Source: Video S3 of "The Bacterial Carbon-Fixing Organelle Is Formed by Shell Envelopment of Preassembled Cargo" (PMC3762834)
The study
The authors use live-cell fluorescence microscopy of the cyanobacterium Synechococcus elongatus PCC 7942 to study how carboxysomes, protein compartments that hold the carbon-fixing enzyme RuBisCO, are made.

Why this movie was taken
To follow the redox environment of RuBisCO in living cells. The cells carry an IPTG-inducible fusion of the RuBisCO large subunit to the redox-sensitive protein roGFP1 (RbcL-roGFP1). Imaging began about 24 h after induction (1 mM IPTG according to the methods), with cells on BG11 agarose pads. It is a single panel overlaying two excitation channels of the same sensor: green is 488 nm excitation, which dominates when the sensor is reduced; magenta is 410 nm excitation, which dominates when it is oxidised. Similar signal in both looks whitish. Bright spots are RuBisCO foci (carboxysomes). White asterisks are pointers added by the authors about 1 µm above foci they single out. One frame every 10 min; the printed clock runs from 0.0 to 16.8 h. Scale bar 2 µm.

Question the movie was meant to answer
What is the redox state of individual RuBisCO foci, and does it change or stay the same over time?

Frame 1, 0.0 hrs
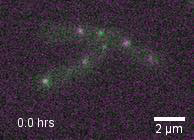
These Synechococcus cells fix carbon in carboxysomes, where RuBisCO is packed with scaffold protein CcmM and carbonic anhydrase inside a protein shell. Bicarbonate pumped into the cytosol enters the shell and is converted to CO2 beside RuBisCO, while the shell is thought to limit CO2 escape. It may also restrict entry of cytosolic reductants such as thioredoxin and glutathione, which photosynthetic electrons help keep reduced. RbcL-roGFP1 tests this: a disulfide forms in the sensor under oxidising conditions, raising 410 nm excitation relative to 488 nm, so each focus reports the redox environment around its RuBisCO.

After about a day of induction, the cells already hold several foci in differing states. They lie in two rows: the lower row's convergent end abuts the upper row, which bends there and runs on to its far end. One upper-row focus near the bend is dominated by the reduced-sensor signal, while its neighbours on either side in the same row lean oxidised; the lower row's three main foci, the weakest at the convergent end, look more mixed. The faint haze between foci, probably unassembled fusion protein in the cytosol, leans reduced. The reduced focus could be a young assembly still open to the cytosol, and the oxidised ones closed carboxysomes, but one frame cannot show age or closure. The overlay is noisy and uncalibrated, so these are relative states; following each focus will show whether they last.

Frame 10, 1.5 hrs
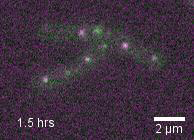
RuBisCO is probably beginning to assemble at a new site in the lower row. Between the middle focus and the one at the far end, where there was only diffuse haze, a weak reduced-leaning focus emerges at about 0.7-1.0 h and is still there, though faint, at 1.5 h. In other work, RuBisCO first condenses with CcmM and the shell is added later (PMC8580825), so a young assembly should still share the cytosol's reducing environment, as this one appears to. An older body drifting into the focal plane could look similar.

The established foci largely keep their states. The two oxidised foci flanking the reduced one in the upper row stay oxidised, while that focus flickers between mixed and reduced without a lasting switch. The haze narrows from about 1.5 to 1.2 µm at the middle of the lower row and at two places along the upper row, so these cells are probably dividing or just divided, and not all neighbours need share a cytosol. The weaker oxidised focus and the reduced one, about 1.0-1.4 µm apart, lie between the same two narrowings, which favours local control over a cell-wide redox shift; the brighter oxidised one is nearly 2 µm away, beyond the bend. The middle focus of the lower row has gone from reduced-leaning or mixed to nearly balanced, but this barely exceeds the flicker.

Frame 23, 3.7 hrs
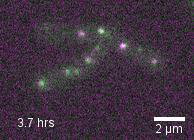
RuBisCO continues to gather at the new lower-row site, which has now persisted for about three hours, so a brief drift into focus is a less likely explanation. It remains weak and mostly reduced-leaning, as expected if a young assembly is still open to cytosolic reductants. A second faint spot beside it, on and off since about 1 h, shows again at 3.7 h, perhaps another small cluster or a loose part of the same one. Another weak spot flickers between the two foci at the far end of the upper row from about 2.5 h and is easiest to see at 3.3-3.7 h, still too faint to call an assembly.

The reduced upper-row focus has tightened from a diffuse patch into a compact, brighter point by about 2.7 h, probably as RuBisCO packs more densely, though a focal shift could contribute. It stays reduced-leaning through 3.5 h, then looks closer to balanced at 3.7 h. This could be the start of oxidation, but one frame is within the flicker. Its oxidised neighbours hold their state. The lower-row far-end focus, slightly oxidised until 1.7 h, has brightened and leans reduced in most frames since, with a swing back near 3.0 h, so fresh, exposed RuBisCO may be joining it. The weak focus at the lower row's convergent end shifts about 0.4 µm inward at 2.2 h without changing state.

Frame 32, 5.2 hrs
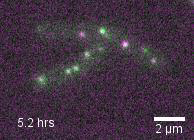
RuBisCO is now probably accumulating at two neighbouring sites in the lower row. The second spot, which came and went earlier, persists from 4.0 h, and by 5.2 h both foci are compact, brighter and about 0.6 µm apart, so it is a separate assembly rather than a loose part of the first. They may have nucleated independently or one may have come from the other; no split is visible. They sit on either side of the row's waist, so they may already belong to different daughter cells. Both stay reduced-leaning.

Two more assemblies are starting in the upper row. The weak spot near the far end is faint through 4.7 h, then sharpens at 5.0-5.2 h and is clearly reduced, as expected if fresh RuBisCO is still open to the cytosol, though a focal shift could contribute. At the row's opposite end, beyond the weaker oxidised focus, a very faint reduced-leaning spot appears at about 3.8 h where there was only haze.

The compact upper-row focus returned to reduced-leaning by 3.8 h and stayed there, so its paler look at 3.7 h was flicker; packing alone has not brought oxidation. Its flanking neighbours remain oxidised. The lower far-end focus now leans reduced in every frame, so its change from a slightly oxidised start has held for over an hour.

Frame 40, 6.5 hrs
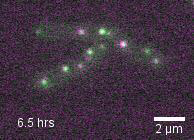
The paired lower-row assemblies are parting and developing unequally. Their spacing grows from about 0.6 to 1 µm, mostly after 5.8 h, which supports two separate bodies. This is probably diffusion plus active positioning: in other work, a ParA-type system spaces carboxysomes along the cell (PMC6328274). The outer one brightens and stays reduced-leaning, probably still recruiting RuBisCO. The inner one, reduced-leaning through 5.8 h, turns balanced to slightly oxidised from 6.0 h: its 488 nm signal falls by about a third while its 410 nm signal holds, as sensor oxidation predicts. This could be early closure of its interior. It also shifts about 0.3 µm in that step, and a faint oxidised-leaning spot lies between it and the middle focus at 6.3-6.5 h, so a swap of bodies is still possible.

The middle lower-row focus has begun to travel toward the convergent end, about 0.4 µm since 5.0 h, without losing its reduced lean. The compact upper-row focus remains reduced, with a weak reduced-leaning satellite beside it from 5.5 h, perhaps another small assembly. Its brighter oxidised neighbour holds its state; the weaker one pales at 6.0-6.3 h but still leans oxidised. The far-end newcomer stays reduced and brightens slowly, and the one at the row's opposite end becomes a distinct, mostly reduced focus from 6.0 h.

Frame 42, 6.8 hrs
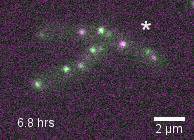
The weak, newly forming assembly near the far end of the upper row remains reduced-leaning, so its RuBisCO is probably still accessible to cytosolic reductants. The authors' asterisk first appears here and probably marks this site. It looks paler at 6.7 h and reduced again at 6.8 h, which is within the flicker, and it has brightened only modestly since 5.2 h. The focus beyond it shifts from balanced to slightly oxidised as their spacing narrows from about 0.9 to 0.6 µm. If the lean holds, two close assemblies would differ in redox state.

In the lower row, the far-end focus jumps about 0.45 µm outward between 6.7 and 6.8 h, as a body moving within the cytoplasm might. The inner member of the pair stays in place and nearly balanced, without returning to the clearly reduced state it had before 6.0 h, while the oxidised-leaning spot beside it disappears. Its partner stays reduced, as do the middle focus, still moving toward the convergent end, and the compact upper-row focus, while that focus's flanking neighbours remain oxidised.

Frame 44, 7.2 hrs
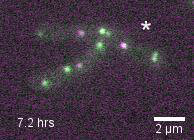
The two assemblies at the far end of the upper row have moved closer together, probably by diffusion within crowded cytoplasm. Separate bodies about 0.6 µm apart at 6.8 h, they form one elongated patch by 7.0 h, which brightens by 7.2 h. Its lobes are barely resolved, so this could be fusion, close apposition or one body passing over the other. The patch leans reduced throughout; the slight oxidation of the outer body has not held, although their blended signals prevent separate readings.

In the lower row, the middle focus completes a long move: it covers about 0.6 µm in this interval and reaches the weak reduced focus that has sat at the convergent end from the start. The two lie side by side at 7.0 h and blend at 7.2 h, so the middle focus is probably passing or pushing up against a smaller, older neighbour. Both lean reduced. The far-end focus moves back inward by about 0.5 µm, so its earlier outward jump was not lasting repositioning. The dim inner member of the pair turns oxidised-leaning at 7.2 h, while its brighter partner remains reduced; one faint reading cannot establish maturation.

The compact upper-row focus and its satellite stay reduced between oxidised neighbours, which pale briefly at 7.0 h but recover, so local differences persist.

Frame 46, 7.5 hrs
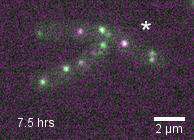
The two assemblies at the far end of the upper row are still separate bodies, which argues against the fusion considered at 7.2 h. They resolve again at 7.3 h and remain about 0.4 µm apart at 7.5 h, their axis tilting and then returning, as close neighbours jostled in crowded cytoplasm might. Both now look nearly balanced rather than reduced-leaning. If this lasts, their RuBisCO may be losing contact with cytosolic reductants, but their signals overlap and the change is within earlier flicker.

The inner member of the lower-row pair looks balanced again at 7.5 h. Its oxidised reading at 7.2 h was brief, but it has not been clearly reduced since 6.0 h. A faint oxidised-leaning patch reappears between it and the middle focus, perhaps a small body moving through the focal plane. The middle focus, now at the convergent end, is compact with a faint patch on its inner side. That patch is probably the weak focus it has just reached, now lying beside or behind it, rather than material splitting off.

The compact upper-row focus stays reduced. Its brighter oxidised neighbour pales toward balance, yet both flanking foci remain more oxidised than it.

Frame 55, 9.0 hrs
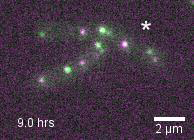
Two neighbouring pairs of assemblies are now diverging in redox state. In the lower row, the inner member leans oxidised in every frame from 7.7 h through 9.0 h, three hours after it left its reduced state. Its RuBisCO has probably lost much of its contact with cytosolic reductants, as expected if a shell is closing, though it is dim and closure itself is not visible. Its partner, about 1 µm away across the row's waist, becomes brighter and stays reduced, probably still recruiting RuBisCO in an open assembly.

At the marked end of the upper row, the inner body returns to reduced-leaning by 7.7-8.0 h while the outer one leans slightly oxidised, so they were not becoming oxidised together. They separate to about 0.7 µm, further weakening fusion.

At the upper row's opposite end, the young focus has tightened, drifted inward and roughly doubled in signal since it became distinct at 6.0 h, and it is clearly reduced, like other young assemblies here. The compact upper-row focus is still reduced after nine hours, and its brighter oxidised neighbour keeps its lean. The lower far-end focus turns nearly balanced only at 8.8-9.0 h, too briefly to interpret.

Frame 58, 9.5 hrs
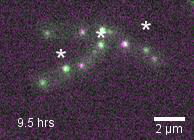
RuBisCO assemblies are holding different redox states at neighbouring sites. At the marked far end of the upper row, the inner body tightens and stays reduced-leaning while the outer one leans slightly oxidised, and their spacing reaches about 0.8 µm. This strengthens the divergence seen at 9.0 h. In the lower row, the dim inner member of the pair stays oxidised-leaning about 1 µm from its bright, reduced partner; white or oxidised edges on such foci probably reflect channel offset.

The weak body beside the middle lower-row focus stretches away from it by 9.3 h and appears as a faint, near-balanced spot about 0.6 µm off at 9.5 h. Since a weak focus was already at this end when the middle focus arrived, a hidden neighbour coming into view is more likely than budding. New asterisks at 9.2 and 9.3 h probably mark the middle focus and the bright partner, both still reduced.

The lower far-end focus stays balanced through 9.3 h, then looks reduced at 9.5 h, a single frame. At the upper row's opposite end, the young focus loses some of its reduced lean by 9.5 h, still within flicker. The compact upper-row focus is partly covered by a pointer, but its exposed edge still looks reduced between oxidised-leaning neighbours.

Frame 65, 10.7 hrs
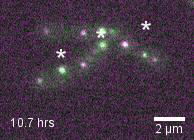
A young RuBisCO assembly at the opposite end of the upper row loses its reduced state. Clearly reduced through 9.2 h, it is balanced at 9.8 h and oxidised-leaning in every frame from 10.0 to 10.7 h. Its 488 nm signal falls by about a third while its 410 nm signal rises, so the sensor is being oxidised rather than merely dimming. It first appeared near 3.8 h, so its reduced phase lasted about six hours. A closing shell that shuts out cytosolic reductants would predict this, though the shell is not visible. The haze around it shows no matching change.

The lower row's bright, reduced partner moves away from the dim inner body between 10.0 and 10.3 h, widening their gap from about 1.15 to 1.4 µm, and it stays there through 10.7 h. That places it nearer midway to the far-end focus, as ParA-type positioning would predict, though diffusion could suffice. Their redox difference survives the move: the inner body stays oxidised-leaning.

The lower far-end focus is balanced from 9.8 h, a smaller change. The marked upper pair keeps its reduced and oxidised members, and the visible edge of the compact upper-row focus still looks reduced under the pointer. Its satellite has moved out to about 0.75 µm. The spot near the middle lower-row focus fades into haze.

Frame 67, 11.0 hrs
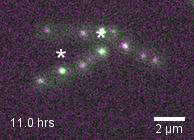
The inner body of the marked upper pair abruptly loses its reduced state, as expected if its RuBisCO loses contact with cytosolic reductants. Compact and reduced-leaning at 10.7 h, it is slightly oxidised at 10.8 and 11.0 h, when it is close to its outer neighbour about 0.9 µm away. Its 488 nm signal drops by about 40% in one 10 min step, whereas its 410 nm signal falls much less, so oxidation accounts for the change better than simple dimming. It resembles the shift an hour earlier at the row's opposite end. Only persistence would separate maturation from flicker. The authors' asterisk for it is gone at 11.0 h; in their companion movie of dividing carboxysomes each pointer precedes its event by a fixed interval and goes out as it happens, so they probably score this as its oxidation.

The middle lower-row focus moves about 0.4 µm away from the convergent end over both steps, and brightens while staying reduced. It has wandered similarly before, so diffusion suffices; its brightening may mean more RuBisCO or better focus.

Elsewhere, states hold: the bright partner stays reduced, its dim neighbour leans oxidised, and the bright oxidised upper-row focus remains so, which argues against a field-wide redox shift.

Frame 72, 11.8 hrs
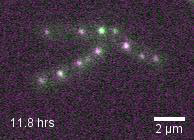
Two RuBisCO assemblies in the lower row are losing their reduced state. The middle focus is reduced through 11.3 h, balanced at 11.5 h and clearly oxidised-leaning at 11.7-11.8 h. The bright partner starts shifting at 11.5 h too, and ends nearly balanced. The middle focus gains 410 nm signal as its 488 nm signal falls, so sensor oxidation is more likely than simple dimming. Shell closure excluding cytosolic reductants would predict such a change within tens of minutes, but closure itself is not visible. In other work, carbonic anhydrase CcaA is active only in the oxidising carboxysome interior (PMC8580825), so such a shift could also mark when an assembly becomes able to fix carbon efficiently.

Their near synchrony could be chance or a shared trigger, but they lie on opposite sides of the row's waist. The faint haze between them shows no matching shift, and the compact upper-row focus is clearly reduced now that no pointer covers it, arguing against a field-wide imaging or redox change. Each asterisk goes out as its focus changes, so the authors probably mark these transitions.

The inner body of the marked upper pair leans oxidised in every frame since 10.8 h, as does the focus at the row's opposite end since 10.0 h. The satellite of the compact focus brightens and sits almost 1 µm from it, still reduced.

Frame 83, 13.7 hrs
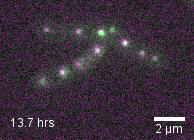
The two lower-row RuBisCO assemblies that began to oxidise around 11.5 h have stayed that way, as expected if a closing shell durably cuts RuBisCO off from cytosolic reductants. The middle focus holds its oxidised lean for two hours, with some paling. The bright partner moves more slowly: balanced through 12.2 h, slightly oxidised at 12.5-12.7 h, and still so at 13.7 h while remaining bright, so dimming does not explain its shift. Their different paces weaken the idea of a shared trigger, and the surrounding haze still shows no matching oxidation.

A faint spot lies about 0.5 µm from the dim inner body, toward the middle focus. It has been there since about 11.5 h and is balanced to reduced-leaning, clearest at 12.5 h, as a small young assembly might be.

The compact upper-row focus stays strongly reduced after nearly 14 hours, as does its satellite. Abundant RuBisCO and time are therefore not enough; it may still be open or stalled before closure. Its brighter oxidised neighbour pales at 13.0 and 13.7 h, within earlier flicker.

The inner body of the marked upper pair and the focus at the row's opposite end have not returned to reduced. The lower far-end focus stays balanced to slightly oxidised, as it has since about 9.8 h, apart from one dim, reduced-looking frame at 13.7 h.

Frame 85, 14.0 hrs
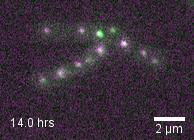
RuBisCO persists at the faint site between the dim inner body and the middle focus of the lower row. The haze there looks looser beside the inner body at 13.8 h and forms a near-balanced to reduced-leaning spot between the two foci at 14.0 h. A weak spot has stayed within a few tenths of a micrometre of this place for over two hours without clearly brightening. A young assembly open to cytosolic reductants would look like this, and the widened gap would leave room for one, but it could equally be unassembled protein or a body just out of focus.

The lower-row assemblies that oxidised after 11.5 h have not reverted. The middle focus keeps its oxidised lean, and the bright partner, though broader and dimmer at 14.0 h, stays balanced to slightly oxidised, so a durable loss of reductant access remains plausible. The compact upper-row focus and its satellite are still clearly reduced, even as the weaker oxidised neighbour comes about 0.3 µm closer, so proximity does not equalise their redox states.

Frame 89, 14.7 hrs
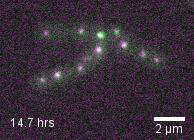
The candidate site in the lower row has not matured: RuBisCO there stays a loose, faint patch instead of condensing, and its redox lean wanders from reduced at 14.2 h to slightly oxidised from 14.3 h. After about three hours without growth, a young assembly is less likely; unassembled protein or a weak body near the edge of the focal plane now fits better.

The bright partner becomes compact again by 14.5 h, so its broadening at 14.0 h was probably a focal change. It remains balanced to slightly oxidised, and the middle focus also keeps its oxidised lean, so both have now held their change for about two to three hours, consistent with lasting exclusion of cytosolic reductants. The partner also shifts about 0.25 µm toward the far-end focus, widening its gap from the inner body to about 1.6 µm. This undoes some of the even spacing, so diffusion may outweigh positioning here.

The compact upper-row focus remains strongly reduced. Its satellite pales at 14.7 h, too briefly to indicate oxidation.

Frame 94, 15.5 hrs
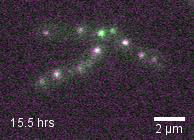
RuBisCO in two reduced assemblies remains exposed to a reducing environment even as they move closer together. The satellite of the compact upper-row focus is clearly reduced again from 14.8 h, so its paling at 14.7 h was flicker. Their gap narrows from about 1.1 to 0.8 µm, but they remain separate. Diffusion could bring them together; a shared origin is possible but not visible.

The assemblies that oxidised earlier show no return to reduced. The middle lower-row focus pales at 15.3 h and 15.5 h but still leans slightly oxidised, while the bright partner stays balanced to slightly oxidised. The inner body of the marked upper pair leans oxidised in every frame, more than four hours after its shift, as does the focus at the row's opposite end after more than five, so lasting loss of reductant access explains them better than flicker.

The lower row's dim inner body fades into haze by 15.5 h, probably by leaving focus, though disassembly cannot be excluded, and the candidate site beside it fades too. On its other side, in the widened gap toward the bright partner, a very faint reduced-leaning spot appears at 15.3-15.5 h, too new to call an assembly.

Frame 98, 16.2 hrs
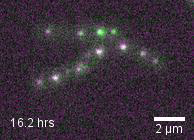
The lower row's dim inner RuBisCO body has not disassembled: it reappears from 15.7 h, is compact and brighter at 16.0 h, then dims again without moving far. Its fade at 15.5 h therefore probably reflected movement out of focus. It still leans oxidised to balanced, as a body cut off from cytosolic reductants might. Beside it, a reduced-leaning haze is clearest at 15.8 h but remains diffuse, so that candidate site still shows no lasting condensation. The very faint spot on its other side, near the row's waist, is present in every frame and leans mostly reduced, so a new small assembly may be starting there.

The compact upper-row focus and its satellite stay clearly reduced and about 0.8-1.0 µm apart. About 1.2 µm from the satellite, the brighter neighbour remains oxidised while shifting about 0.3 µm, which again argues for redox control at each assembly. The weaker neighbour is only near balanced.

None of the assemblies that oxidised earlier becomes clearly reduced. The middle focus and bright partner stay balanced to oxidised-leaning, now for over four hours, so flicker is an increasingly poor explanation.

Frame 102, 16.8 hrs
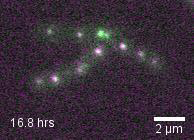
The two reduced assemblies in the upper row come together abruptly. The satellite stays about 0.9-1.0 µm from the compact focus through 16.7 h, then lies only about 0.4 µm away at 16.8 h. Such a jump fits a mobile body in crowded cytoplasm. Two peaks are still resolved, so fusion is not shown. Both remain reduced-leaning, and the compact focus has shown no lasting oxidation in nearly 17 hours; its RuBisCO is probably still reachable by cytosolic reductants.

The lower row's middle focus and bright partner end oxidised-leaning, about five hours after their shift. The haze beside the dim inner body spreads but still does not condense, while the faint reduced spot near the row's waist persists. Across the movie, the clearest changes run from reduced to oxidised without lasting reversal, at different times in different assemblies. Five do so: the inner body near 6 h, the focus at the upper row's opposite end near 10 h, the inner body of the marked pair near 11 h, and these two near 11.5 h. This supports local maturation, probably closure against reductants, although the shell itself is never seen.

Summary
Synechococcus packs RuBisCO into carboxysomes, whose protein shell probably keeps out the reductants of the cytosol. RbcL-roGFP1 reports this redox environment in each assembly. At 0.0 h, reduced and oxidised foci already lie in the same row. New foci then emerge faint and mostly reduced-leaning: a pair in the lower row between about 1 and 4 h, one near the far end of the upper row from about 2.5 h, one at its opposite end from about 3.8 h and a satellite of the compact upper-row focus at 5.5 h. Most later oxidise, each at its own time. The dim inner member of the pair leaves its reduced state at about 6.0 h and leans oxidised from 7.7 h. The opposite-end focus shifts at 9.7-10.0 h and the inner body of the marked upper pair at 10.8 h. The middle lower-row focus follows within 20-30 min at 11.3-11.7 h, and the bright partner more slowly from 11.5 h to 12.5 h. None returns to clearly reduced by 16.8 h. The compact upper-row focus and its satellite remain reduced almost throughout. These local changes fit assembly in a reducing cytosol followed by closure, although no shell is visible.

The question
Individual foci differ in redox state, and several change. Five assemblies go from reduced to oxidised or balanced and stay there for 5 to 11 hours. In the four later ones, every reading after the shift is more oxidised than the typical reading before it; the early inner body is dimmer and could have been swapped with a neighbour at 6.0 h. In each, the 488 nm signal falls while the 410 nm signal largely holds or rises, so dimming alone does not explain the change. Other foci hold their state over the same hours: the bright upper-row focus stays oxidised and the compact one reduced, and the haze does not shift, so a field-wide imaging or redox change is unlikely. The reverse is rare. The lower row's far-end focus goes from slightly oxidised to reduced between about 2 and 4 h while brightening, then returns to balanced by about 9.8 h, and the oxidised upper-row foci drift slowly toward balance, perhaps as fresh fusion protein joins. The overlay is uncalibrated, so states are relative, and closure is inferred. It agrees with the authors' companion movie, where a RubisCO focus gains shell protein CcmK4 only after hours, and with Synechococcus PCC 7002, where carboxysomes are more oxidised than the cytosol while shell-less procarboxysomes can match it (PMC12935002).

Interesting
1. The compact upper-row focus stays reduced for nearly 17 hours, although it stops brightening after about 8 h. Its satellite also stays reduced for over 11 hours, while the weaker oxidised focus probably lies in the same cell. They may have stalled before closure, perhaps because overexpressed RbcL-roGFP1 outruns shell supply. The persistence is clear; the cause is a guess. Co-imaging a shell protein and measuring recovery of roGFP after oxidant challenge would test it.

2. The reduced phase varies in length: about 11 h for the bright partner, 8 h for the inner body of the marked pair, 6 h for the opposite-end focus, and 2-5 h for the dim inner one. Brighter assemblies do not close sooner. Closure may depend on local shell recruitment rather than age or size. I am moderately sure, since first appearances are faint. Calibrated ratios for many foci, timed from nucleation, would test it.

3. The upper row keeps its length, about 10 µm, for 17 hours, and the waists in the haze do not clearly deepen, while foci still form and oxidise. Maturation may not require growth. I am unsure, because the haze only approximates cell outlines and light or IPTG could slow growth. Phase-contrast imaging under varied light and induction would test it.

